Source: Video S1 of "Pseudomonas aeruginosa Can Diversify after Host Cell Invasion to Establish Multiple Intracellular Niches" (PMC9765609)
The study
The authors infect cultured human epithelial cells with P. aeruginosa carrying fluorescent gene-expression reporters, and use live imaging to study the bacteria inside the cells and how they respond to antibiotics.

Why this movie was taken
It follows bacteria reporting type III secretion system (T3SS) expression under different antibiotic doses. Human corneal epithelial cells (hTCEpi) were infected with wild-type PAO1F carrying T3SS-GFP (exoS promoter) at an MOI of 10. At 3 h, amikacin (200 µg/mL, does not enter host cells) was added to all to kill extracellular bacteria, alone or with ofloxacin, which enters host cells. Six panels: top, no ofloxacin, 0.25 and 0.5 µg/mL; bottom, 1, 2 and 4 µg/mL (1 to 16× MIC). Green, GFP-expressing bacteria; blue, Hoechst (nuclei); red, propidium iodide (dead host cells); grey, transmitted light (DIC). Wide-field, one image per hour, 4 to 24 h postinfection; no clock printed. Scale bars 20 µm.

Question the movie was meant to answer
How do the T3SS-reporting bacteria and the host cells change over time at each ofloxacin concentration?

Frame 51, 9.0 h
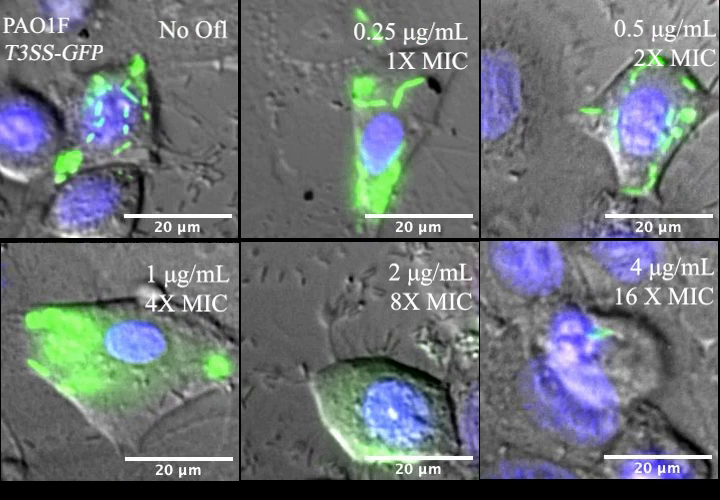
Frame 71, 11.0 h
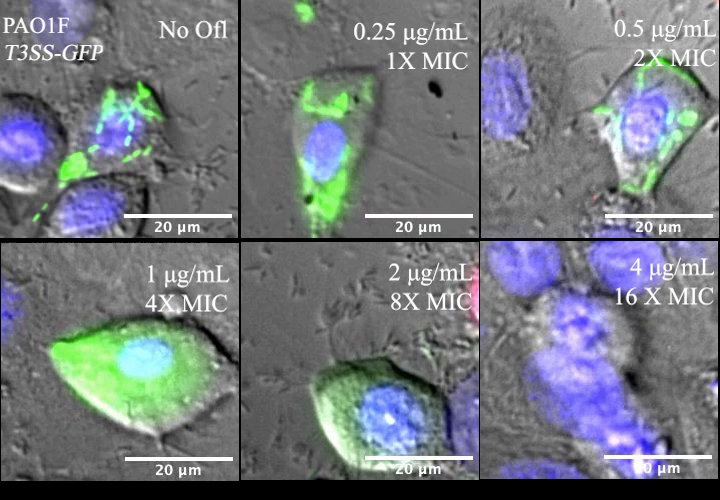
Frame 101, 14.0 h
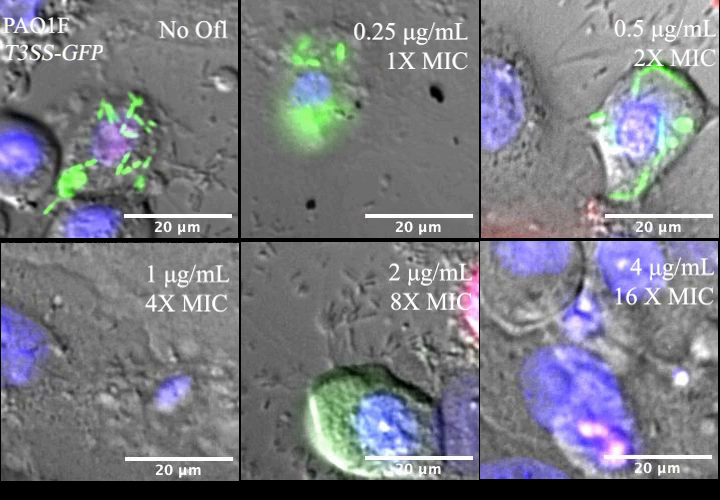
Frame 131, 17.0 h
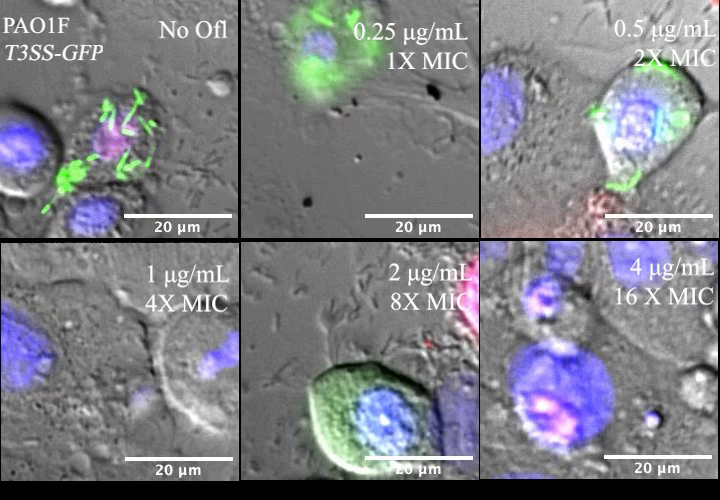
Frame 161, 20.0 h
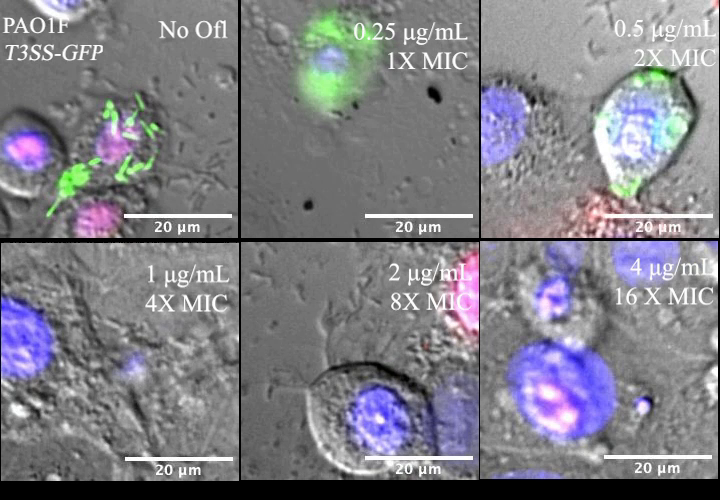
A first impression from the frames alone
A host holding released bacterial protein for about twelve hours loses it within one frame, before propidium iodide becomes visible. Seen: the haze builds from 7 h and is stable to 19 h. It is gone at 20 h while the outline remains. Propidium iodide is faint in the nucleus at 21 h and strong by 22 h. Known: propidium iodide is far smaller than GFP, so a small pore should admit dye before GFP leaves. Inference: the first lesion is probably large, with dye binding or accumulation lagging, or dye entered below detection. The cell does not obviously balloon. Quenching of GFP by acidification, or selective proteolysis just before lysis, are alternatives that the notes do not fully exclude.

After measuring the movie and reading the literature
Dying cell loses green protein before dye shows
In one infected corneal cell, green protein from the bacteria inside it stayed for about eleven hours and then all visible green vanished between two hourly pictures; a dye that marks dead cells was not detectable in that picture and built up over the next two to three hours.

This rests on one cell, and the tests that would settle cause (minute-scale imaging, a pH-insensitive protein, raw channels) could not be run.

In the 2 µg/mL panel a corneal cell carries green rods from 5 to 7 h, which give way to a diffuse haze [1]. That this is GFP freed by dying bacteria is inferred. The paper's Fig. 3A shows the same cell green throughout at 12 h [15].

The haze lasts about eleven hours. It peaks near 14 h at 54 units and is 43 at 19 h. At 20 h it is gone: the patch reads -7 and no pixel is clearly green [37]. The cell does not balloon or collapse; edges shift 2 px or less [22]. Nuclear red at 20 h is at the floor set by two PI-negative nuclei (0.096 against 0.076 and 0.094), then 0.44 at 21 h and 1.17 at 22 h [22]. Red fills the cytoplasm from 22 h [37]. With one image per hour, 'within one frame' means within an hour [2].

The likeliest meaning, about 70%, is ordinary permeabilisation shortly before the 20 h image, with PI building up afterwards. Of 12 other PI-positive regions in the three movies, 6 take two or three images to approach their maximum, as this cell does, but 6 do so in one [38]. Slow dye is thus common here without being the rule, and those cells cannot show a delay before first dye. In pyroptotic macrophages GFP falls abruptly minutes after a smaller dye enters, and PI is slower than that dye [29, 36]. Another macrophage study reports cytosolic dye lost just before PI enters [32]. A large lesion is not required, because GFP can pass gasdermin pores in that work [29]. Which opening acted here is untested.

Two rivals stay open. GFP may have been quenched or degraded before the membrane opened; total loss in an hour makes this less likely. The green channel may be missing from 20 h: no independent object proves otherwise, and faint debris green, at compression level, also falls at that time [11, 17]. PI appearing in the same cell one image later argues against coincidence [22].

Neither other movie, in the hours viewed, has a GFP-filled host [12, 13], and sibling cells here vanish whole [17]. The paper shows the haze, but nothing I read or viewed reports its loss or its order relative to PI [3, 9, 15, 16, 28, 39, 40]. What is new is only the setting: apparently bacterial GFP as the lost protein in one human corneal cell. It is a modest example of a known sequence.

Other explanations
1. GFP dimmed or degraded before the membrane opened (acidification, proteolysis), about 15%. For: PI truly lags, outline unchanged [22], and 6 of 12 other cells take up PI faster than this one [38]. Against: loss is total in one interval [37]; that would need strong whole-cell acidification or very quick breakdown of a compact protein (established knowledge). Not excluded.

2. Green channel missing or rescaled in this panel from 20 h, about 10%. For: no independent green object in the panel proves that the channel was live; faint debris green (81 pixels above 3 units at 19 h) also falls, to 4 at 20 h and 0 at 21 h, though it is at compression level and spread from neighbouring colour cannot be excluded [11, 17]. Against: PI first appears in the very next image of the same cell [22], which would be a coincidence. Other panels keep green at 20-24 h [17], but they are separate recordings.

3. PI entered before or with GFP loss but stayed undetected, about 4% as a separate account (it overlaps the best explanation). Weak red under GFP cannot be read before 20 h [22].

4. Bleaching, drift, focus: about 1%. GFP is near level for hours, edges move 2 px or less, DIC texture unchanged [22, 37].

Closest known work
Nearest: PMC10611922 (opened passages). Dying macrophages lose a cytosolic dye 'just before' PI influx and keep organelles. Same order; differs in cell, probe, trigger and minute sampling.

PMC5682879 (opened): single pyroptotic macrophages; GFP lost abruptly 4-5 min after Sytox Blue entry, can pass gasdermin pores; PI slower than Sytox Blue. Same: abrupt GFP loss, slow PI. Differs: a nucleic-acid dye enters first; host-made GFP.

PMC8853526 (opened) and PMC10597407 (opened): same laboratory, hTCEpi cells, T3SS-GFP and hourly PI; lytic death delayed by ExoS and involving caspase-4. Passages read score PI positivity, not loss of released GFP.

PMC10987646 (opened): NINJ1 needed for timely PI uptake and dextran release in ferroptosis. PMC6294780 (opened): calcium entry precedes PI by minutes in pyroptosis.

Left as new: only the setting, one human corneal cell in which the lost protein was bacterial GFP apparently freed under ofloxacin. Searches 20, 33 and 34 returned no matching title or opening.

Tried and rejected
Green-channel control: no bright independent green object in the panel by 19 h; debris green is at compression level and also falls at 20 h, which goes against the reading or is uninformative [11, 17].
Escaped GFP around the cell: background green is clipped to zero at every hour, so uninformative [4, 17].
PI before 20 h: unreadable under GFP in merged RGB [22].
'PI always rises slowly here': rejected, 6 of 12 comparison cells are at 80% or more in their first positive image [38].
Nuclear swelling at 20 h (3,378 to 3,621 px): rejected, the mask depends on GFP overlap [11].
Faint red at 20 h in the colour map [4]: matches Hoechst bleed in PI-negative nuclei [22].
Sibling cells as repeats: they vanish whole [17].

